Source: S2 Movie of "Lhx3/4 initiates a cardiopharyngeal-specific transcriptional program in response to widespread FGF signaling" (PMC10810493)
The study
The authors work on the tunicate Ciona robusta, an invertebrate chordate, and test whether the homeobox transcription factor Lhx3/4 has a role in specifying the cardiopharyngeal progenitor cells, which give rise to the heart and some pharyngeal muscle. They use CRISPR-Cas9 knockdown, misexpression, imaging and RNA sequencing.

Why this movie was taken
It is part of the examination of hearts in living juveniles after knockdown. Embryos were electroporated with Mesp>nls::Cas9::nls (Cas9 in the cardiopharyngeal founder lineage), guide RNAs targeting Lhx3/4, and PC2>Kaede, a fluorescent marker used only to select transfected animals. They were reared to the first ascidian stage (Stage 6, days 7 to 9). This is an experimental animal; a control is in a separate movie. Single panel, greyscale transmitted light, Zeiss LSM 980; no fluorescence is shown. At this stage a normal heart is an outer pericardial sphere around a single-cell-layer myocardial tube that contracts peristaltically. Nothing is labelled in the frames. Frame interval and scale are not given.

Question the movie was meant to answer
What are the structure and movement of the heart in a juvenile whose Lhx3/4 was targeted?

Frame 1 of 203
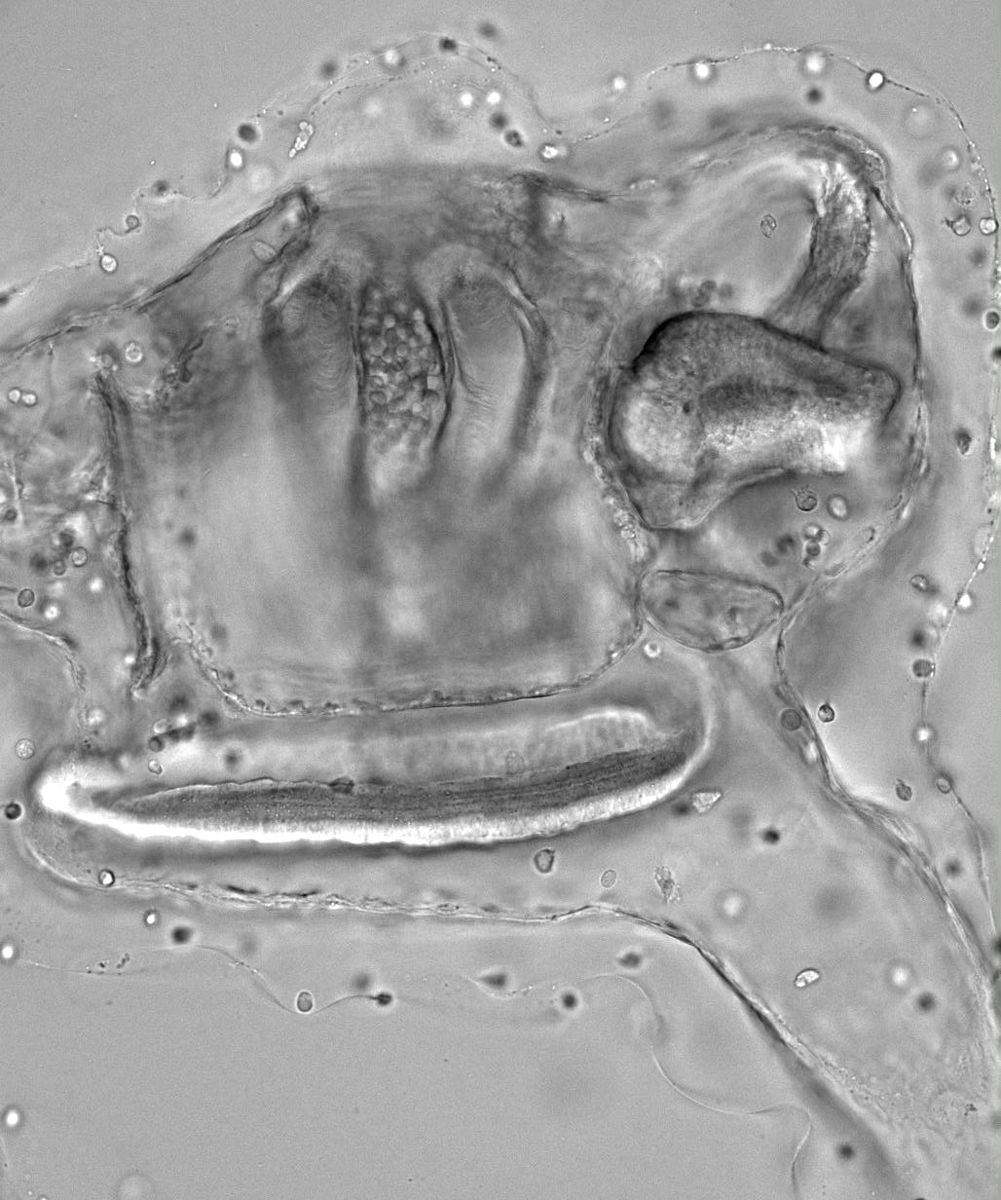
This is a living first-ascidian-stage Ciona juvenile: a filter feeder whose pharynx, opened by ciliated gill slits, sits above the endostyle, the mucus-secreting groove along its ventral side. The stomach and intestine lie behind the pharynx, the attachment stalk extends away ventrally, and blood cells float in the open body spaces. The heart is most probably the small, thin-walled oval sac wedged between the stomach and the posterior end of the endostyle, the expected site.

Normally the pericardium encloses a one-cell-thick myocardial tube, whose striated cells contract in travelling waves, pushing blood through vessel-like channels without valves; in tunicates the direction reverses periodically. Both layers come from the Mesp-expressing founder lineage, where Cas9 was targeted against Lhx3/4, so the test is whether this lineage can still build and drive a heart. Such editing is usually mosaic, so unedited cells may contribute.

At this moment the gut, endostyle and gill slits look well formed, so the animal is not grossly arrested. The sac has a continuous, smooth outer wall, consistent with pericardium, but inside I see only faint, irregular cell-like material and no clear myocardial tube. One focal plane could miss a tube, and a still frame cannot show whether anything beats.

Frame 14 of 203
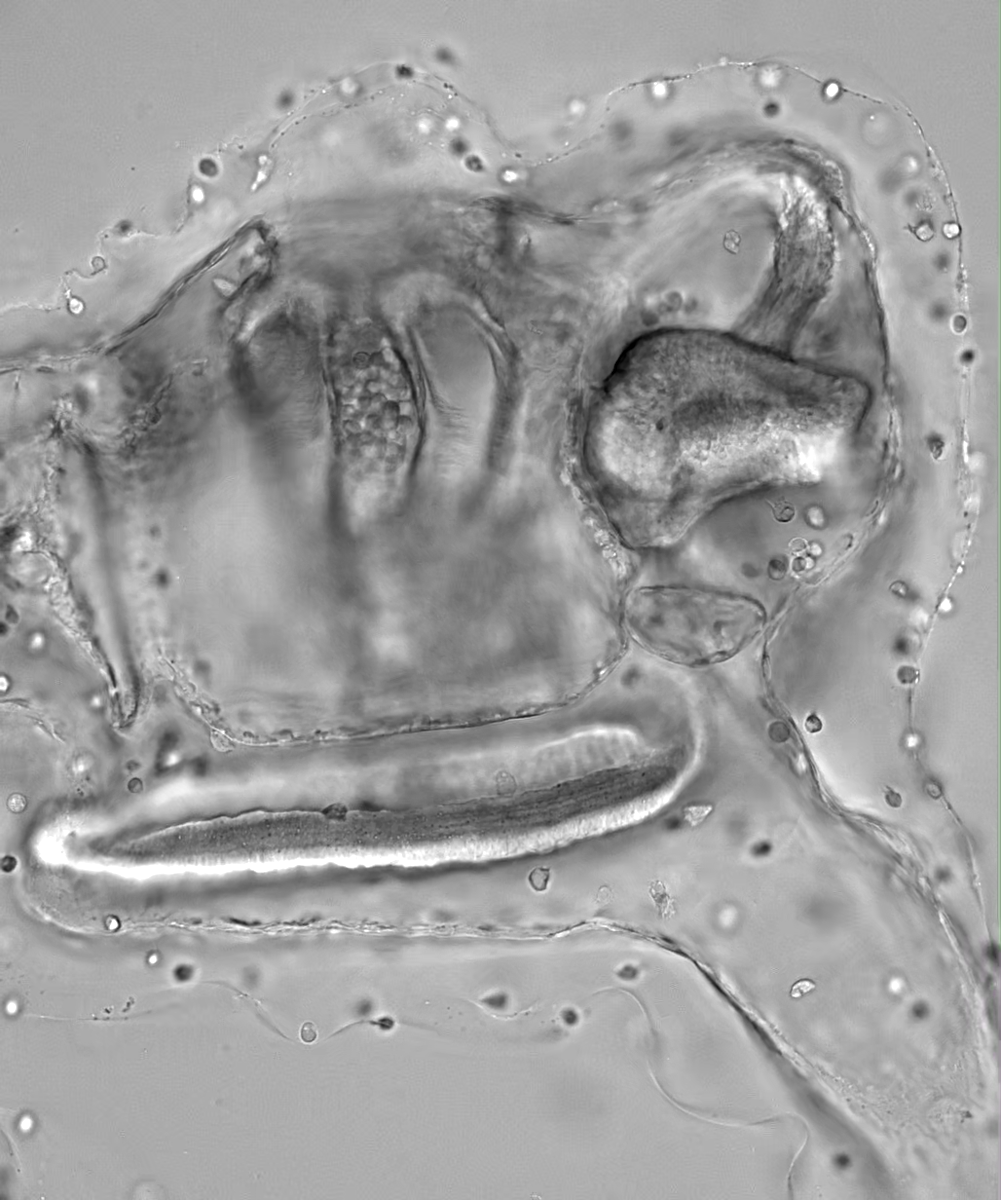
The juvenile relaxes into a new posture, probably recovering from a contraction that ended before the recording began. The pharynx, gut and upper tunic swing together toward the oral end and ventrally, and the anterior end of the endostyle drops furthest, while the lower stalk moves much less. The turn of roughly 3.5° is fastest at the start, over half done by frame 6, and then slows steadily, as expected for relaxing muscle or elastic recoil and not for a fresh twitch. The anterior pharyngeal edge, straight at first, comes to slant, and the fibres at the base of the oral siphon give way to folded tissue.

Blood cells at the siphon base and beside the anterior endostyle change places while this relaxation runs and then largely come to rest, so the changing siphon shape, not a heartbeat, probably moves that fluid. Cells near the stalk mostly just follow the body.

The presumed heart sac rides along with the gut, keeping its oval outline and the same pattern of contents, with no travelling constriction. Fine curved lines already cross a clear posterior gill slit. They stir, then settle abruptly at frame 11, which suggests that its long cilia start to beat and are arrested again.

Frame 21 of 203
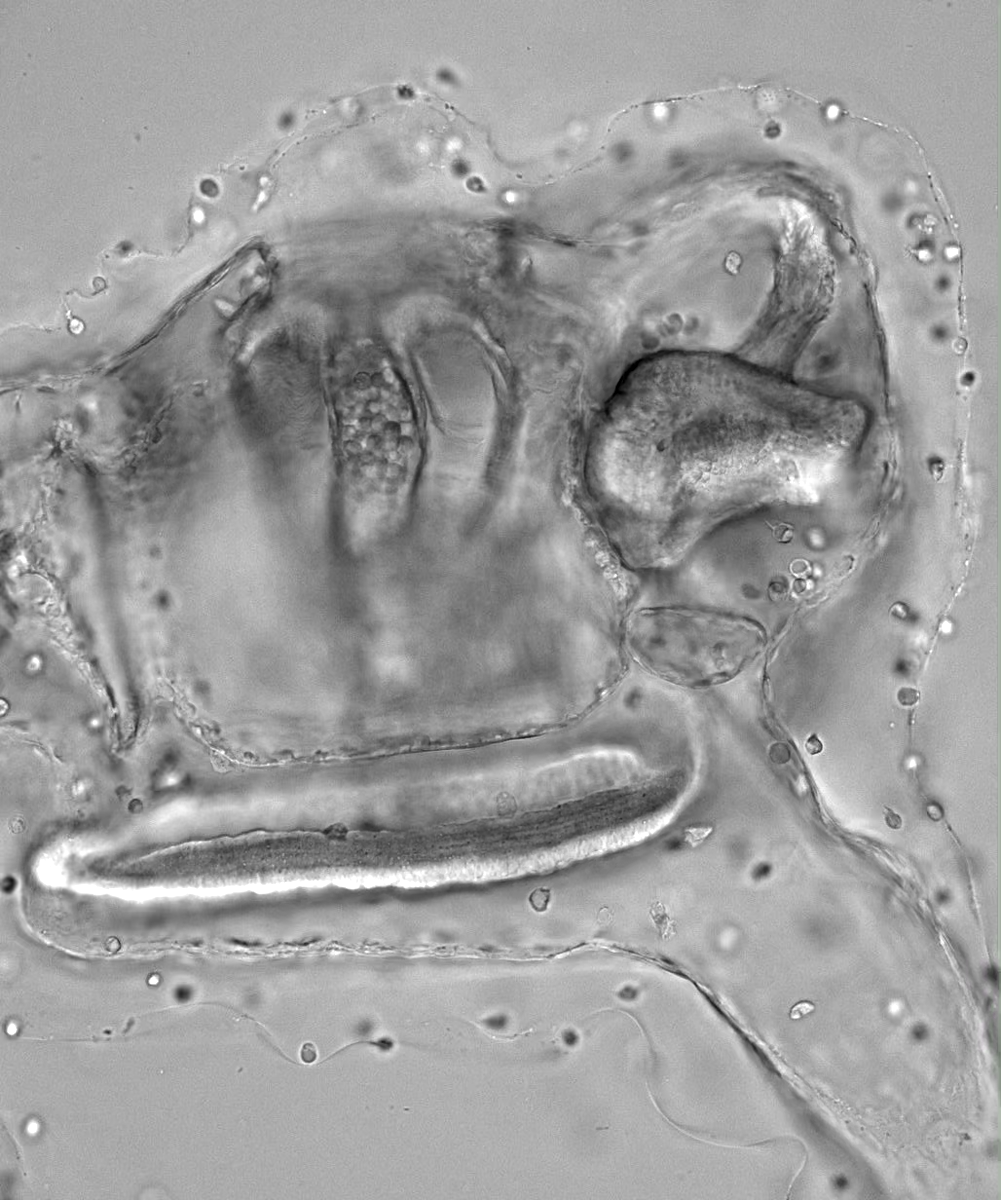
The juvenile holds a steady posture over this interval. Gut, endostyle, tunic and stalk shift together by the same amount, so this is drift of the whole field, not another swing of the body.

The posterior gill slit stays clear, with fine curved lines lying across it and little movement among them, so its long rim cilia are probably still arrested. The anterior slit next to it keeps changing texture, so the arrest looks local to one slit and not a general stop of the pharynx.

The presumed pericardium keeps its oval outline, with no constriction passing along it. The cell-like material inside keeps its pattern, changing no more than the resting stomach wall above it, so nothing here looks like twitching myocardium. I still see no clear, continuous tube wall.

The blood cells just ventral to the stomach, near the sac, stay clustered, and most cells in the stalk and around the gut keep their places. A working ascidian heart normally drives blood cells through these spaces, so this points to little or no pumped flow. With no known frame interval, a pause between beats remains possible.

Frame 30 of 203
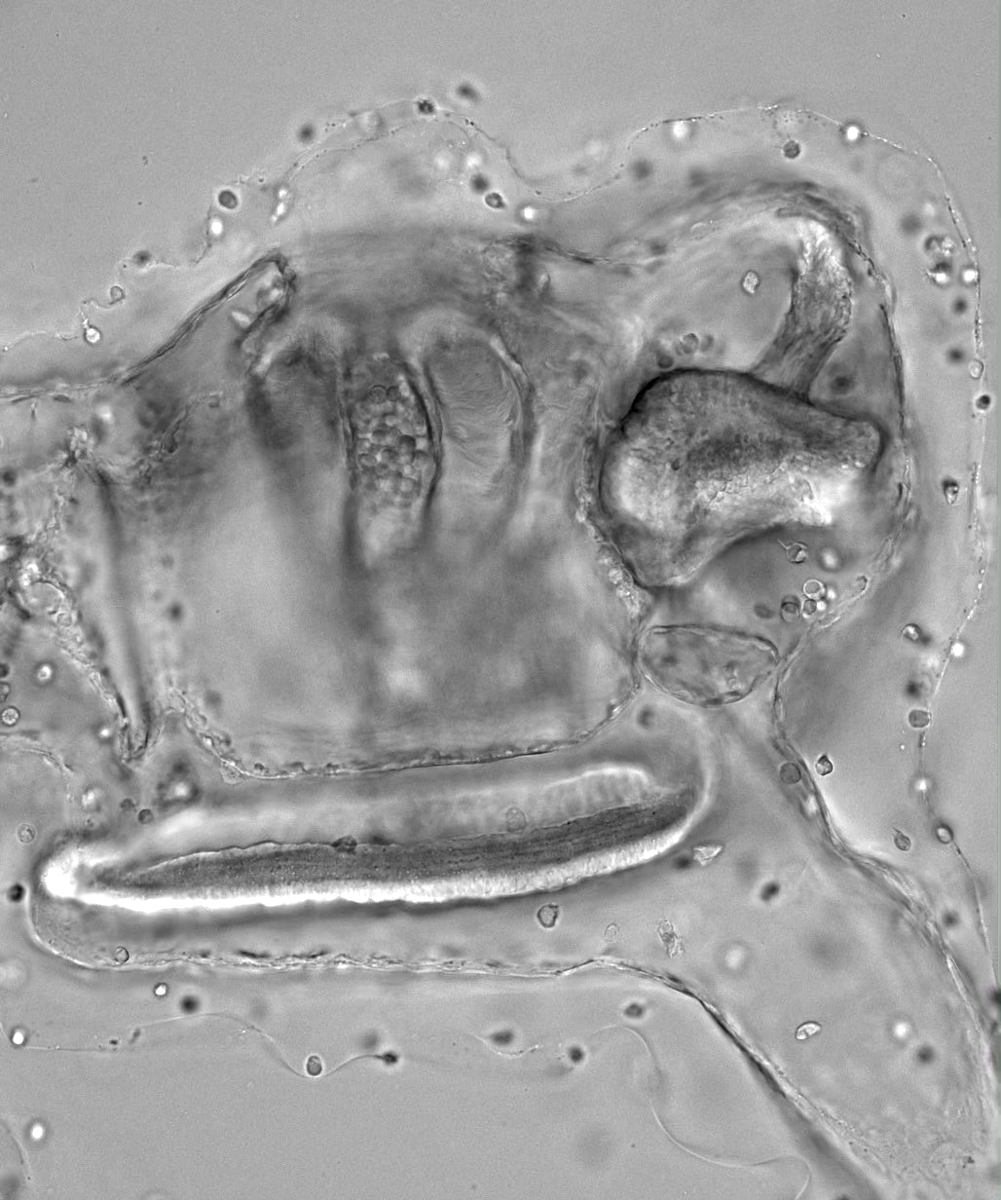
The posterior gill slit begins to move water again: the fine curved lines that lay still across it start to stir along the rim, and by the end of the interval their pattern differs clearly from before. Its long cilia are probably resuming their beat after an arrest, while the anterior slit has stayed active.

The juvenile itself tilts slightly, by less than a degree, as a single unit. Stomach, endostyle, tunic and the blood cells around them turn together, and no organ deforms, so this looks like passive settling or a very gentle lean on the stalk, not a contraction of siphon or body-wall muscle.

The presumed pericardium again keeps its length, width and smooth rim, and no constriction travels through it. The cell-like material inside changes hardly more than the resting tissue around it and still does not resolve into a tube wall. Blood cells clustered ventral to the stomach keep their arrangement and move with the gut, so I see no clear sign of pumped flow. The pharynx is thus becoming active while the heart sac shows no coordinated beat; a resting pause, or a tube outside this plane, remains possible.

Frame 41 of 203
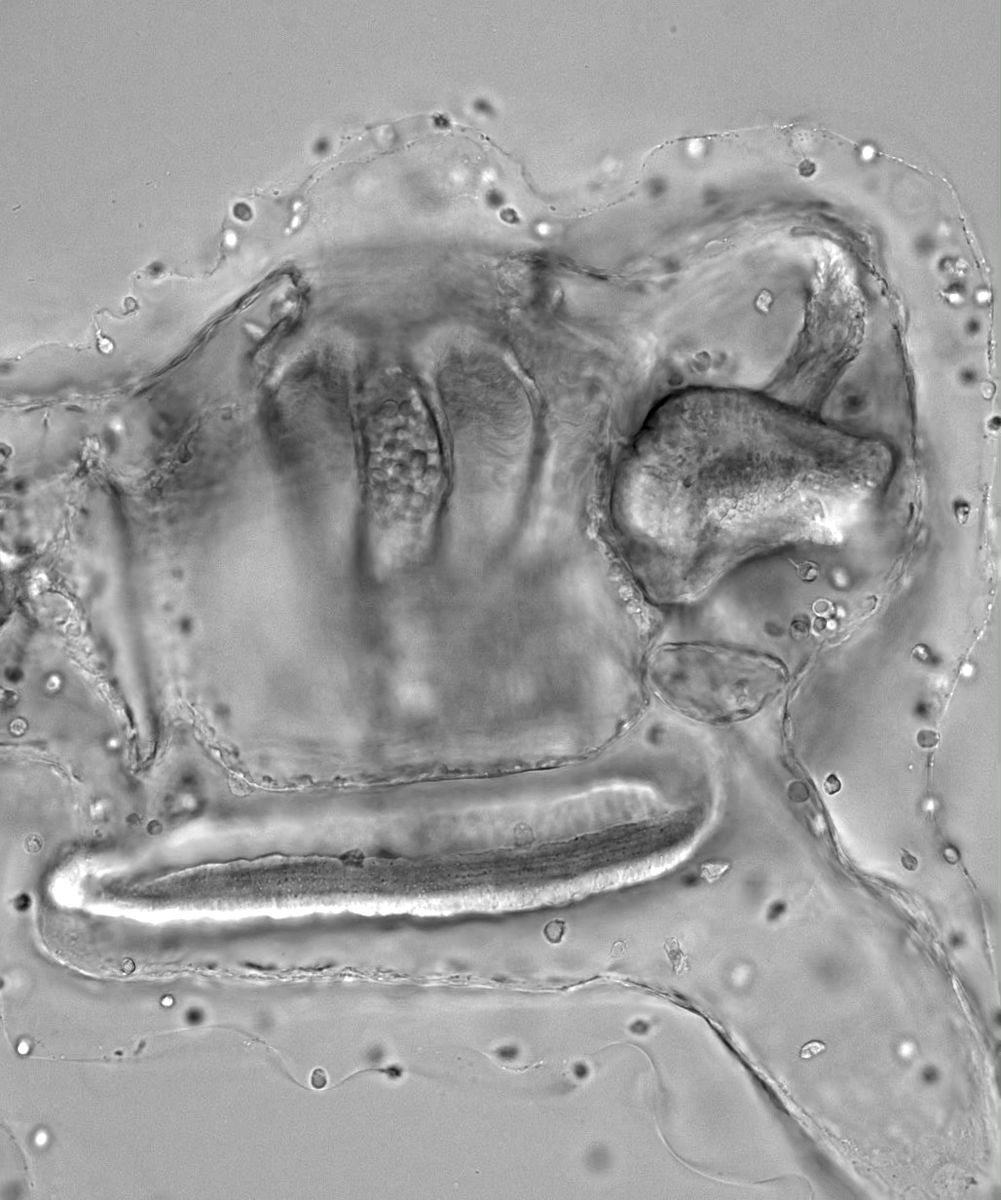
The posterior gill slit fills with a shifting haze as its cilia probably regain their full beat, while the heart sac beside the stomach stays still. The texture across the slit changes in every frame, whereas the rounded pharyngeal cells next to it hold their pattern, so moving cilia explain it better than a change of focus. Feeding current is therefore probably restored.

The juvenile makes another very small tilt on top of drift, with stalk, tunic, pharynx and gut turning as one stiff body. Nothing squeezes or folds, so siphon and body-wall muscle are probably quiet.

The presumed pericardium keeps its oval size and closed rim. The faint lines and pale patches inside keep the same arrangement and flicker no more than the stomach, the endostyle wall or the quiet fluid of the stalk, so I see no evidence of twitching myocardium or of loose cells jostling. No change progresses from one end to the other and no tube wall resolves, so this is not a peristaltic wave.

The blood cells ventral to the stomach stay clustered, and cells in the stalk keep their spacing, so little blood moves here.

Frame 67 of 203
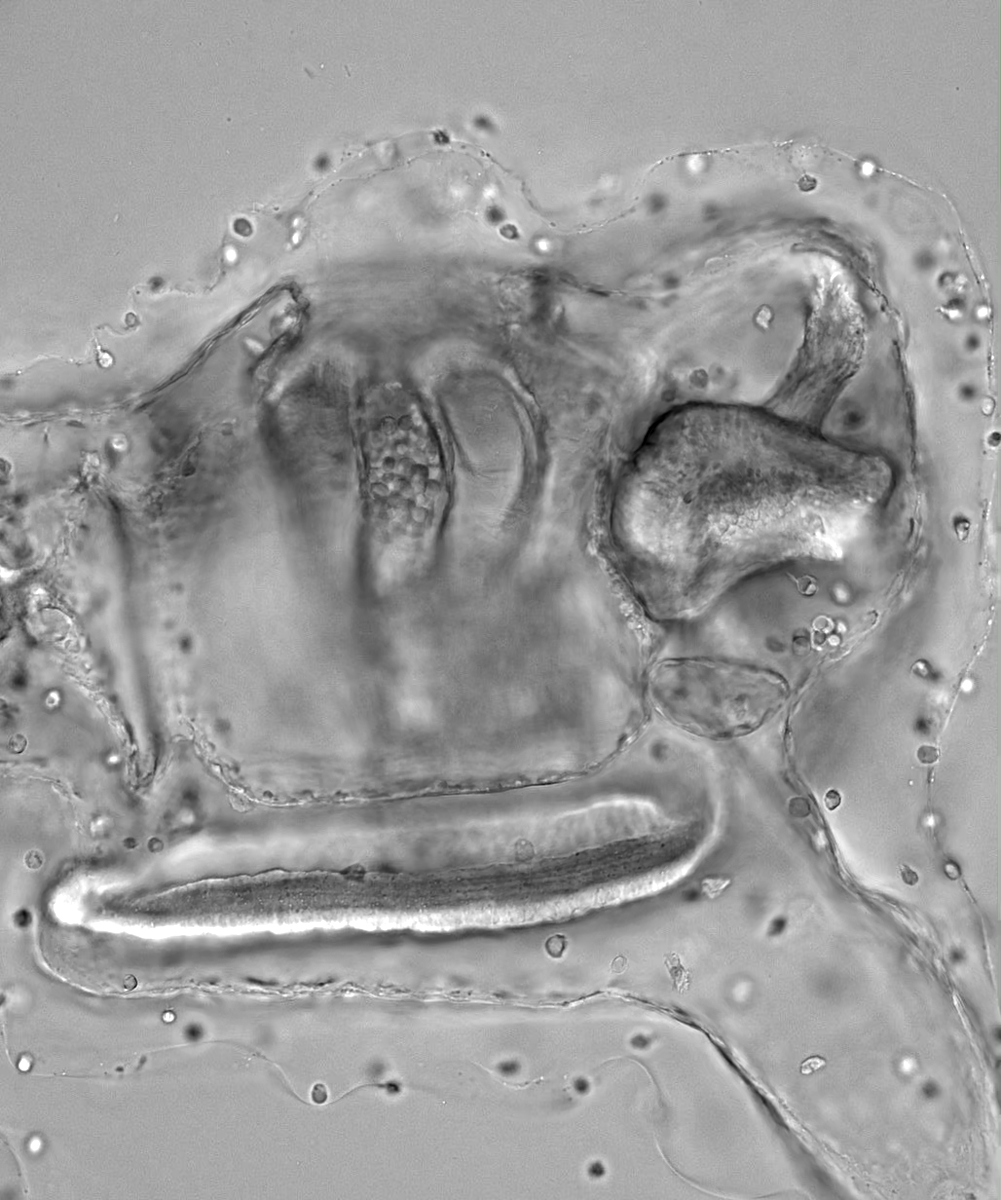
The juvenile's pharynx is the active part now, while its heart still shows no coordinated beat. Midway through the interval the posterior gill slit clears: its hazy interior gives way to a sharply outlined oval, and fine curved lines then appear across the gap. The lines are probably long cilia on the slit's rim, whose stroke has slowed, paused or changed. In adult Ciona, nerves can arrest these cilia, stopping the feeding current. Slight refocusing may contribute, since the rounded cells of the neighbouring pharyngeal wall also sharpen.

Gut, endostyle, stalk and outside particles shift together, so the body itself only drifts. The presumed pericardium keeps its closed oval shape, and its faint inner strands change only subtly, with no travelling constriction or resolved myocardial tube. Blood cells in the stalk keep their spacing, and those ventral to the stomach stay clustered with at most small rearrangements. This continued lack of bulk flow fits weak or absent pumping, though a resting pause remains possible.

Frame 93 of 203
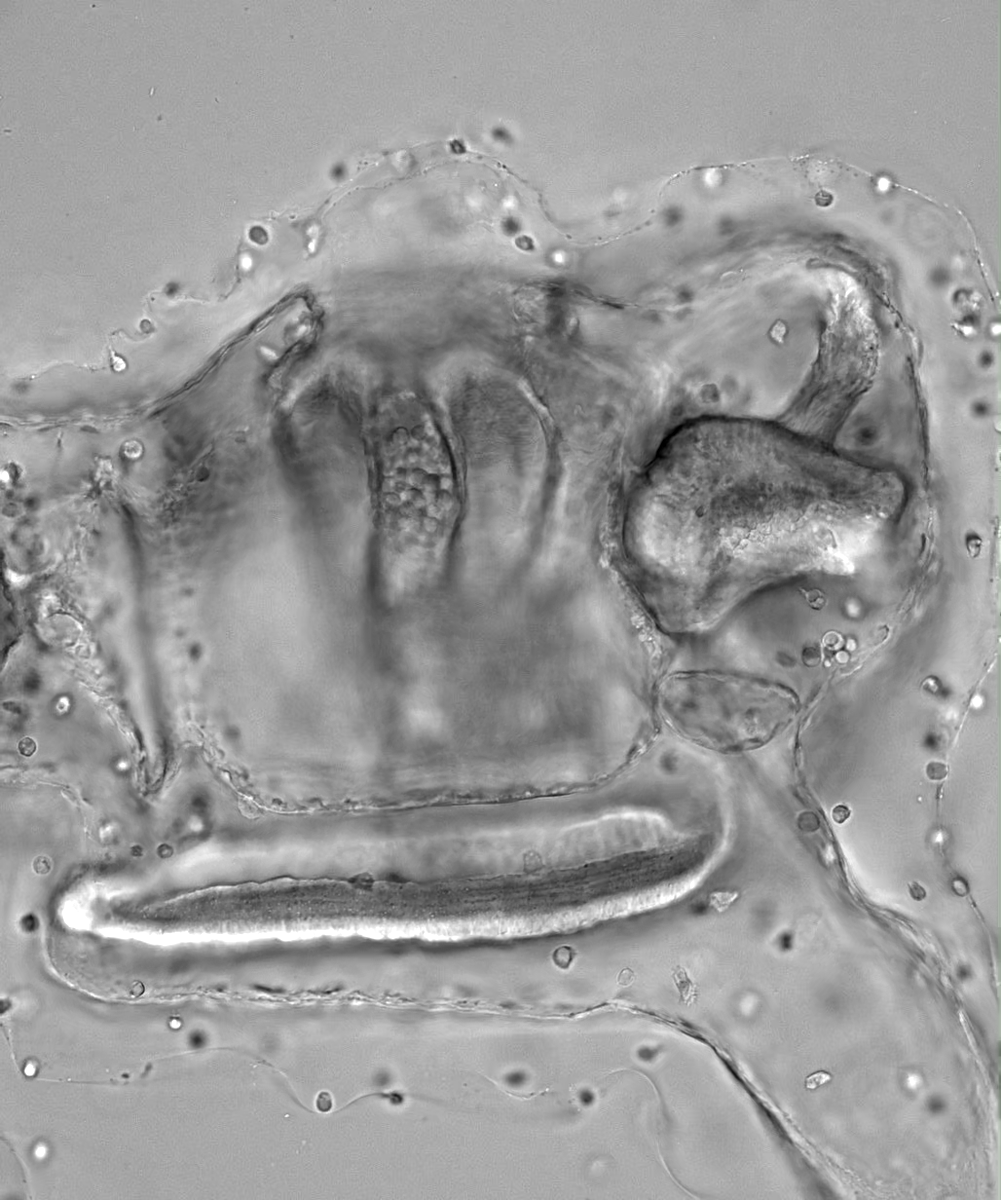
The pharynx appears to restart its feeding current while the heart still shows no coordinated beat. Early in the interval the posterior gill slit is clear, with fine curved lines across it. The lines begin to sweep about, then give way to haze that persists, as expected if the rim cilia paused and then resumed beating. The anterior slit stays active throughout, and the stomach and endostyle stay similarly focused, so a ciliary arrest confined to one slit explains this better than refocusing.

The body only drifts and tilts stiffly, and the presumed pericardium goes with it, keeping its closed oval rim. Inside, the short strands and rounded, cell-like bodies hold the same layout from start to end of the interval, so neither peristalsis nor twitching is evident. Still no continuous myocardial tube resolves in this plane. Blood cells ventral to the stomach shift at most slightly within their cluster, and those in the stalk keep their spacing. Pumping therefore looks weak or absent, but a resting phase between beats cannot be excluded without the frame interval.

